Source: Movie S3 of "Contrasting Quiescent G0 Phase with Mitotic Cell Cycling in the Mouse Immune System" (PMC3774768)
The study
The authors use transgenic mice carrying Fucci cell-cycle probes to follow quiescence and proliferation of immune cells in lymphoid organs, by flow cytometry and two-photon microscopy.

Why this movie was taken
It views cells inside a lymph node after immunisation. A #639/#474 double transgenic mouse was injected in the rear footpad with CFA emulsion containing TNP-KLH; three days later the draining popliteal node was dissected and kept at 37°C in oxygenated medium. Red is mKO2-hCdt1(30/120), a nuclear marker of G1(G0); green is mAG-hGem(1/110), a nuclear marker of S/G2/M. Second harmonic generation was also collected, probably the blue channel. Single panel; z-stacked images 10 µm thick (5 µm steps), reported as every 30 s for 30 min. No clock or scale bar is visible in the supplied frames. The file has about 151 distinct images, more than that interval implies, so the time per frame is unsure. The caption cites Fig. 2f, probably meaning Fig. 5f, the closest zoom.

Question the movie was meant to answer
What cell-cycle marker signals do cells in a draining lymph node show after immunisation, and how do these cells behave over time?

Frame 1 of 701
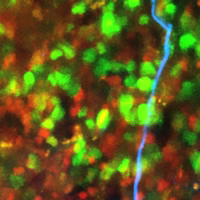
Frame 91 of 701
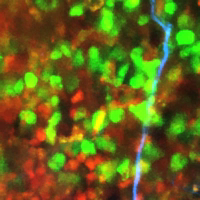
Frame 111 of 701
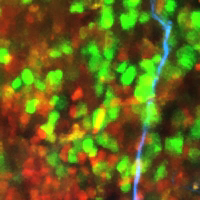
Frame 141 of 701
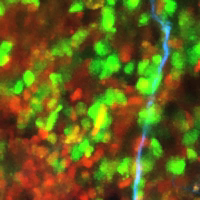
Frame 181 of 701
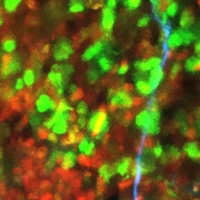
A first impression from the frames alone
A sessile hCdt1 strip keeps an hGem-positive body that shifts along it, while other S/G2/M cells press in and leave. Seen: the hCdt1 strip stays at one place and angle throughout. The hGem body over it covers the middle early on. It lies lopsidedly to the right around 201-221 and sits at the upper end, rounder, by 471-701, leaving a bare hCdt1 tail. Several blasts touch it and separate (141-201, 341-361, 421-461). Known: in a single G1/S nucleus the two probes should occupy the same outline. Inference: two apposed cells fit better, perhaps a stromal nucleus with a long-tethered blast, or a phagocyte holding labelled material. Some hGem signal remains over the strip after each visitor leaves, so one lasting partner, or replacement by new cells, must also be explained. Depth drift could uncover part of the tail, but would not easily explain visitors arriving and leaving in opposite directions.

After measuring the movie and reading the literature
A fixed red strip overlapped by green cells
In one mouse lymph node, one slim stationary red strip carries a bright green dividing-phase signal for nearly half an hour, but the green comes off part of the strip, so it is best read as separate overlapping cells; whether one green cell stayed or several took turns cannot be told.

A lymph node three days after immunisation is packed with motile cycling lymphocytes moving through a fixed scaffold. The question is whether one odd yellow object is a single nucleus between phases, or more than one cell. Contact in depth, identity and replacement cannot be settled from this clipped projection; visit enrichment was tested and not found.

The object is real: one strip, in 71 of 71 distinct images. It is about 15 by 4 um and keeps its place and angle. The green body does not keep its place on it. It lies to the lower right around 201-261, and 8-16 px up the strip from 461. The lower tail is bare red in 26 of 71 images, 21 of them among the last 30. Correlation between colours inside the strip falls from about 0.55 to near zero. One nucleus holding both probes should not do this, so the reader's inference of two objects is supported, at about 80%.

Bright green lies somewhere on the strip in 65 of 71 images, more than at any of 25 places with similar local green. Chance traffic alone therefore does not explain it, although the site was picked for being green. Either one cell stayed, or cells replaced each other promptly. One episode suggests replacement: as a large visitor leaves at 421-461, mid-strip green drops from 252 to 182 while red hardly changes, and a body reappears higher. But other stationary green spots dip as often, and the visitor hides the occupant. I call it even.

Three results lower the interest. Visitors are no more frequent or longer than crowding predicts: four entries against a median of three. Focus drifts, with collagen signal falling fivefold. Other landmarks creep upward by 4-14 px, so part of the slide is shared movement.

Movie S2 is the same recording, so there is no independent repeat, and no second clear example in its wider field.

The paper's full text says only that green nuclei appear in the draining node. Fig. 5f, a still of this region, shows near the same place a round yellow-green cell against a curved orange-red element, unremarked; that fits two objects. Lymphocytes lingering for tens of minutes against stationary stroma are already described with labelled stroma. What is left is a cell-cycle label on one example.

My reading: a fixed elongated nucleus, stromal or endothelial by shape only, with cycling cell or cells lying over it. Its practical lesson is that yellow in a Fucci tissue projection need not mean a G1/S cell.

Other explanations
1. One G1/S nucleus with both probes, distorted by clipping, projection and drift. For: early strip lies within the green ellipse at the same tilt, correlation ~0.55; only 5 of 41 images before 411 show a bare tail. Against: 21 of 30 later images do, and the outlines differ in width. About 7%.
2. Macrophage or dendritic cell with labelled material. For: yellow granular material nearby. Against: smooth, stable strip; whole-cell-sized green. About 7%; untested without markers.
3. Focus drift alone revealing the tail and a different deeper green cell. For: SHG falls fivefold; bare tail is mainly late; landmarks share upward movement. Against: rapid reversible green change at 421-461 while red stays bright. About 6% as sole cause; as a contributor, likely.
4. Bleed-through making the body: very unlikely; bright red pixels have median green 98, the body is clipped.
Within the best reading, single long-tethered partner and replacement are sub-cases, not separable here.

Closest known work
Nearest opened: PMC9715433 (passages read): intravital popliteal LN; T and B cells crawl between endothelium and FRCs, dwell T 21 +/- 18 min, B 30 +/- 22 min, and cross at hot spots. Same: lymphocytes lingering for tens of minutes against stationary stroma. Differs: labelled stroma, 3D tracks, HEVs, no cell-cycle label.
PMC4865483 (review, passages read): T cells migrate along FRC network and contact DCs. Same: passing contacts with sessile cells. Differs: not cycling cells.
PMC4755752 and PMC6743022 (search openings only): FRC-driven T-cell motility; brief to arrested T cell-DC contacts.
Left as new: only that the lingering cell is in S/G2/M by Fucci and the sessile nucleus is mKO2-positive, in one example.

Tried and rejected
Visit-rate excess: none (grid positions overlap, so are not independent). Exchange at 421-461 as proof of replacement: withdrawn, since other sessile green spots dip as often and the mobile window cannot separate visitor from occupant. My first statement that Fig. 5f lacks the object: corrected after enlargement. Second example in the wide field: none clear. Single-image template tracks jumped; drift re-measured on 10-image means. The occupancy null picks random places, whereas the strip was chosen for its green, so its low rank is biased by selection.

